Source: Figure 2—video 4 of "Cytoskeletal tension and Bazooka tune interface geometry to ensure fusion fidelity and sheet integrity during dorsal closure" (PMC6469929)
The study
The authors film dorsal closure in living Drosophila embryos, when the two flanks of the epidermis, separated by the amnioserosa, move towards the dorsal midline and fuse. They ask how the flanks are matched and how a continuous sheet is made, following cell shapes, junctions, the cytoskeleton and the polarity protein Bazooka (Par3).

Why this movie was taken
It is part of the basic description of protein distribution in unperturbed embryos. The only label is genomic Bazooka GFP, shown as a heat map (dark blue low, yellow to white high). Single panel, dorsal-up view; by the paper's convention anterior is left, and the upper and lower flanks are the embryo's right and left. The methods describe such movies as projections of 7–8 confocal slices. The printed clock runs from 0.0 to 74.5 min, about 0.5 min per distinct frame (inferred). Scale bar 20 µm. Yellow arrowheads were added by the authors to mark places along the midline.

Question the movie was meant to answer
Where is Bazooka in the epidermal cells at the fusing edges and midline, and does its distribution change over time?

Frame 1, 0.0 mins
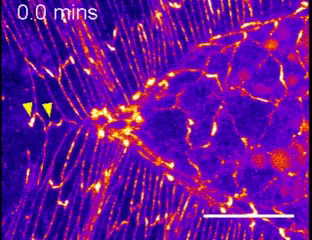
Dorsal closure seals a gap in the back of the embryo. Two epidermal flanks advance over the amnioserosa, a sheet of large, flat cells that contract and are lost as the gap shrinks. In other work, closure is driven by amnioserosa contraction, an actomyosin cable along the leading edge, and zippering at the canthi, where protrusions from opposing cells match and adhere. The matched cells must then replace a free edge with an ordinary epithelial junction. Bazooka (Par3) helps position and maintain adherens junctions, so its GFP can test whether leading-edge cells lack it along their free front and when it appears at the new midline contact.

Closure is well under way here. The flanks converge on one canthus, and behind it they already meet along a seam, where Bazooka marks short, zigzag stretches of contact (arrowheads). Epidermal cells are stretched toward the midline, with Bazooka broken into dashes along their long sides. At the leading edge, it is patchy, with bright spots near where those side junctions end. The strongest signal is a tangle at the canthus, probably crowded junctions of leading-edge and constricted amnioserosa cells, although projection would add overlapping layers. Within the open amnioserosa, cells remain broad, with uneven Bazooka along bent borders.

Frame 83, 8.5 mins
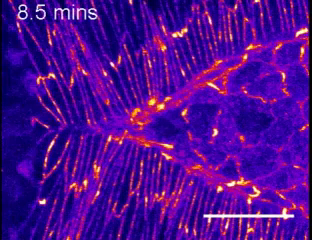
The canthus is zippering: the flanks draw together and their front cells are paired closer and closer to the amnioserosa. Relative to the zigzag contacts, which flow away with the sealed tissue, the canthus gains roughly 6–7 µm. The two leading edges close in by about 6–8 µm in total, one flank moving more than the other, and the amnioserosa cell at the canthus narrows, consistent with contraction and zippering acting together.

Bazooka lags behind this approach. Just behind the canthus, side junctions of the two flanks end 2.5–4 µm apart across a strip of faint, diffuse Bazooka, so these fronts may only be meeting now, over amnioserosa remnants. Strong continuous bands occur only in the older zigzag. New contacts probably adhere first and recruit Bazooka later: in the same study's E-cadherin embryo, a continuous E-cadherin line already follows close behind the canthus. The zigzag's shortening and dimming need not mean loss, because that tissue probably curves out of the imaged slices.

The tangle at the canthus had vanished by the next time point, along with the round amnioserosa spots, so my crowded-junction reading was probably wrong; a different depth in the first projection fits better.

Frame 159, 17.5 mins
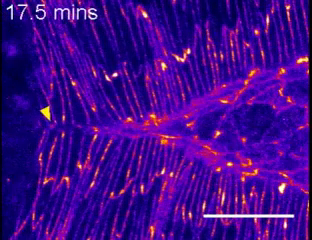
The canthus keeps zippering as the amnioserosa cell in its corner is squeezed to a sliver. Both flanks move another 4–6 µm inward, and sealed epidermis drifts away from the opening. Measured from one bright side-junction end, the amnioserosa corner recedes by roughly 10–13 µm. Fresh pairing probably accounts for most of this, though stretching could contribute.

Bazooka still has not caught up. Even the stretch that was already clear of the hazy canthus strip at 8.5 minutes remains mostly faint 9 minutes later, with only scattered spots and short patches, some near the arrowhead. Several side junctions end nearly opposite partners across the midline, leaving a Bazooka-poor gap. Cells therefore seem to keep their Bazooka-poor fronts after meeting, so the maturation lag probably exceeds 9 minutes in these older contacts, unless the new junction lies partly below the imaged slices. The bright cluster on one leading edge is drawn in beside the seam without spreading into a band. The older zigzag has left view, so its fate cannot be judged.

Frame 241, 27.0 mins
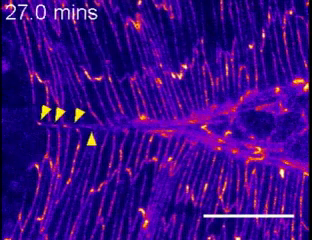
The seam starts maturing: Bazooka builds up along contacts that closed earlier. Well behind the canthus, the nearly empty midline gains isolated Bazooka spots and short dashes from about 19–22 minutes (arrowheads), which a thin, still uneven line then begins to link. Several dashes first appear between the ends of side junctions, so Bazooka probably accumulates locally on the new contact rather than only spreading from existing junctions. The neighbouring side junctions do not brighten to match, making a focus shift a less likely explanation.

The lag depends on when these cells are counted as joined. Traced back through the drift, all of this tissue had been passed by the amnioserosa corner by 8.5 minutes, over 10 minutes before Bazooka appeared. But the brightest spot's cells were still in the hazy strip then and left it only near 17.5–20 minutes, so their contact may have recruited Bazooka within a few minutes of really closing. Nearer the canthus, Bazooka is still diffuse or in separate patches along the two edges. The new line is straighter and weaker than the first zigzag, perhaps an earlier stage of it.

Meanwhile, both flanks advance about 4 µm and the seam gains roughly 7–8 µm as the amnioserosa shrinks.

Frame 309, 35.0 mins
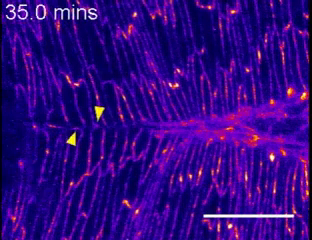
Bazooka recruitment advances along the seam behind the zippering canthus, but the maturing line fills in piecemeal. The first spot and dash drift away with the sealed tissue, keeping roughly the same spacing, which fits patches held on particular contacts. A further dash forms on the canthus side of them, then fainter patches appear near side-junction ends (arrowheads). The contacts between them stay weak or thin out, so the linking line I described at 27 minutes was probably not a stable step toward a band.

Closer to the canthus, the two edges still carry separate Bazooka strips with a weaker gap, probably because these fronts still face amnioserosa remnants. Farther from the midline, bright crosswise junctions persist about one cell length back. They are probably the rear borders of leading-edge cells, suggesting that these cells keep Bazooka at the rear while their fronts recover it slowly.

The canthus advances about 7–8 µm relative to nearby epidermis as the flanks move another 2–3 µm inward.

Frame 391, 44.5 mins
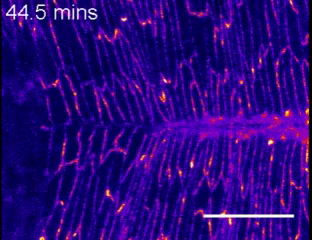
Closure changes from a narrowing wedge to two almost parallel edges, while the sealed seam behind the canthus matures slowly. The facing edges, about 13 µm apart at the open end, draw in to about 6–7 µm, with roughly half of that narrowing by 39.5 minutes. Broad amnioserosa cells are no longer distinguishable; the diffuse, patchy Bazooka between the flanks is probably their crowded remnants overlapping leading-edge cells.

The zipper advances another 5–7 µm relative to drifting epidermis. As it passes, the paired Bazooka strips fade, leaving a faint seam, as expected if they marked edges still facing amnioserosa. Bazooka seems to leave the old interface before the new junction gains it.

Recruitment is real but local: one weak midline dash at 35 minutes roughly doubles in strength by about 42.5 minutes, while side junctions hold steady and neighbouring contacts stay faint. It then shrinks to a spot at the limit of visible tissue, where curvature out of focus could explain the loss.

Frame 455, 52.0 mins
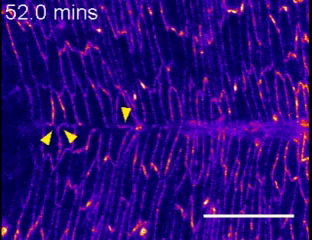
The leading-edge cells are replacing their old fronts with shared midline junctions, still one contact at a time. In the older seam, Bazooka marks short, kinked contacts between slightly offset side junctions (paired arrowheads). Closer to the canthus, a straight dash (single arrowhead) joins a bright side-junction end, while neighbouring contacts remain faint. The dash lies on tissue that was beside the canthus at 44.5 minutes, so recruitment here took under about 8 minutes. The lag is therefore not fixed, and probably depends on how each cell pair matches.

Much of this appears abruptly in one step near 50 minutes, when the tissue jumps 3–4 µm along the midline and older epidermis reappears, suggesting a refocus or embryo movement; the bright end itself could already be made out through the haze beforehand. The zipper's apparent gain of about 9 µm falls mostly there too, so its timing is unreliable. The recovered tissue supports curvature as the cause of earlier dimming.

Ahead, the hazy strip between the flanks narrows to roughly 3–5 µm, consistent with the last amnioserosa being covered.

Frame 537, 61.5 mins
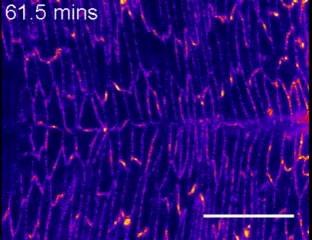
The leading-edge cells convert much of the older seam into a nearly continuous line of midline junctions. The dash beside the bright side-junction end lengthens by 1–2 µm as its upper-flank cell broadens at the front. Toward the canthus, Bazooka fills the two marked gaps by about 58 minutes, first as a kinked contact, then a straighter one. On the older side, separate spots join into a stepped line that shifts where opposing side junctions are offset, probably letting each cell border more than one partner. The gain is unlikely to be just refocusing, because nearby side junctions hold steady or dim slightly.

Ahead, Bazooka appears on the midline before the haze has cleared. Spots visible within the strip from about 54 minutes join by 58–59 minutes into a thin, kinked line (arrowheads at 59 and 59.5 minutes). Only then does the haze thin by a third to a half over some 14 µm, while the flanks move less than 1 µm closer. These fronts had therefore probably met side by side already, with amnioserosa remnants lingering beneath them and then sinking or being lost, though a small focus change could contribute. They gained Bazooka at or soon after meeting, while somewhat older contacts remain faint.

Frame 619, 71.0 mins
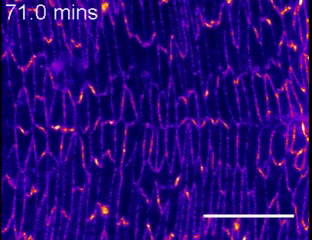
The midline is changing from a matched seam into ordinary, staggered epithelial contacts. At the junction I followed earlier, one upper-flank side junction met several lower-flank ones at a bright Bazooka spot. By about 64.5 minutes it slips along the midline, ending roughly 2–3 µm from them. The crowded meeting point becomes an offset contact rich in Bazooka, probably as tension from both flanks lets the cell next door gain a second partner.

In the stretch that has just lost its haze, the thin Bazooka line bends into a zigzag by about 63 minutes and then brightens, so these contacts stagger within some 5 minutes of the line first forming. The slightly older contacts beside it gain less, so contact age alone does not set the order.

The remaining haze clears almost to the far end, leaving a faint seam. Landmarks several cells back still approach the midline by about 1 µm per flank, so the flanks keep shortening slightly toward it after sealing.

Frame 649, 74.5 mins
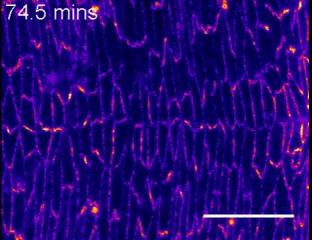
The flanks have met along nearly the whole visible midline, and their front cells keep turning a matched seam into shared junctions. Staggering now reaches the youngest contacts: just ahead of the zigzag, the faint, almost straight seam bends into kinks between side junctions (the two lower arrowheads), as opposing cells probably settle into offset positions. In the zigzag itself, one part flattens into a straighter stretch and Bazooka dims unevenly, so its earlier brightening was not a steady climb to a stable level; small focus changes could contribute.

Older contacts keep their Bazooka. The brightest spot and its neighbouring dash even out into one band, yet a Bazooka-poor gap persists beside it, and the middle of the seam remains weak. Haze lingers only at the far end.

Over the movie, Bazooka is sparse where fronts first meet and recovers at the midline contact by contact. That fits front cells regaining a junctional side after fusion, still incompletely here. Bazooka alone cannot show when adhesion itself forms.

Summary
Dorsal closure turns two free epidermal edges into one continuous sheet. The flanks advance as the amnioserosa shrinks, and leading-edge cells meet partners at the canthus. These cells must then rebuild a junctional side where they had a free front.

From 0 to about 35 min, the canthus zippered forward while the amnioserosa narrowed. Behind its corner lay a hazy strip, probably amnioserosa remnants, and then a seam with little Bazooka, although side junctions reached it from both flanks. Isolated Bazooka spots and dashes appeared on this seam from about 20 min, but not all persisted. By 44.5 min the open edges were nearly parallel and the remaining amnioserosa was probably crowded between them. From about 54 min Bazooka contacts formed within the remaining strip, and its haze thinned over a long stretch between about 58 and 61.5 min.

From 52 to 61.5 min, dashes in the older seam joined into a nearly continuous stepped line. Matched contacts then became staggered, and by 74.5 min the flanks had met along almost the whole visible midline. Bazooka was widespread there but still uneven.

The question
Epidermal cells carry Bazooka mainly as dashes on their side and rear junctions. At the fusing edge it is patchy, with spots near side-junction ends (0 and 17.5 min), and the newly sealed seam is mostly faint (17.5 and 44.5 min). The distribution does change: Bazooka builds up on midline contacts, forming a stepped line by 61.5 min and a more extensive, uneven one by 74.5 min. Side junctions do not brighten in parallel, which argues against refocusing alone.

The movie answers clearly that midline Bazooka recovers after fusion, but only partly when and where it does so. Amnioserosa signal overlaps the edges and hides the moment of contact, curvature and a jump near 50 min affect visibility, and no second junction marker is present. In the same study's E-cadherin embryo, a continuous line follows close behind the canthus, which suggests that adhesion precedes Bazooka.

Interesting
1. Bazooka recovers contact by contact. Some contacts stayed poor for about 10 min or more, one gained a dash within about 8, and younger contacts could overtake older ones. Match quality or local tension may set the delay. I am fairly sure of the pattern, less of the exact lags, and not of the cause. Imaging E-cadherin alongside Bazooka in one embryo, with laser cuts of individual contacts, would test this.

2. Matched cells become offset after sealing. By about 64.5 min one side junction had slipped 2–3 µm along the midline, younger contacts formed a zigzag by about 63 min, and the youngest had kinked by 74.5 min. Staggering could give each cell several partners and strengthen the sheet. I am moderately sure; tracking membrane-labelled cells while perturbing myosin or Bazooka would test it.

3. In the last opening, a Bazooka line formed at 54–59 min, before the haze there thinned and with under 1 µm of further approach as it did. Near-parallel edges may therefore meet side by side over amnioserosa that lingers beneath them, and recruit Bazooka almost at once. This is tentative because haze is an indirect sign and focus may have shifted slightly; a separate amnioserosa label with deeper, faster stacks would show when edges touch.

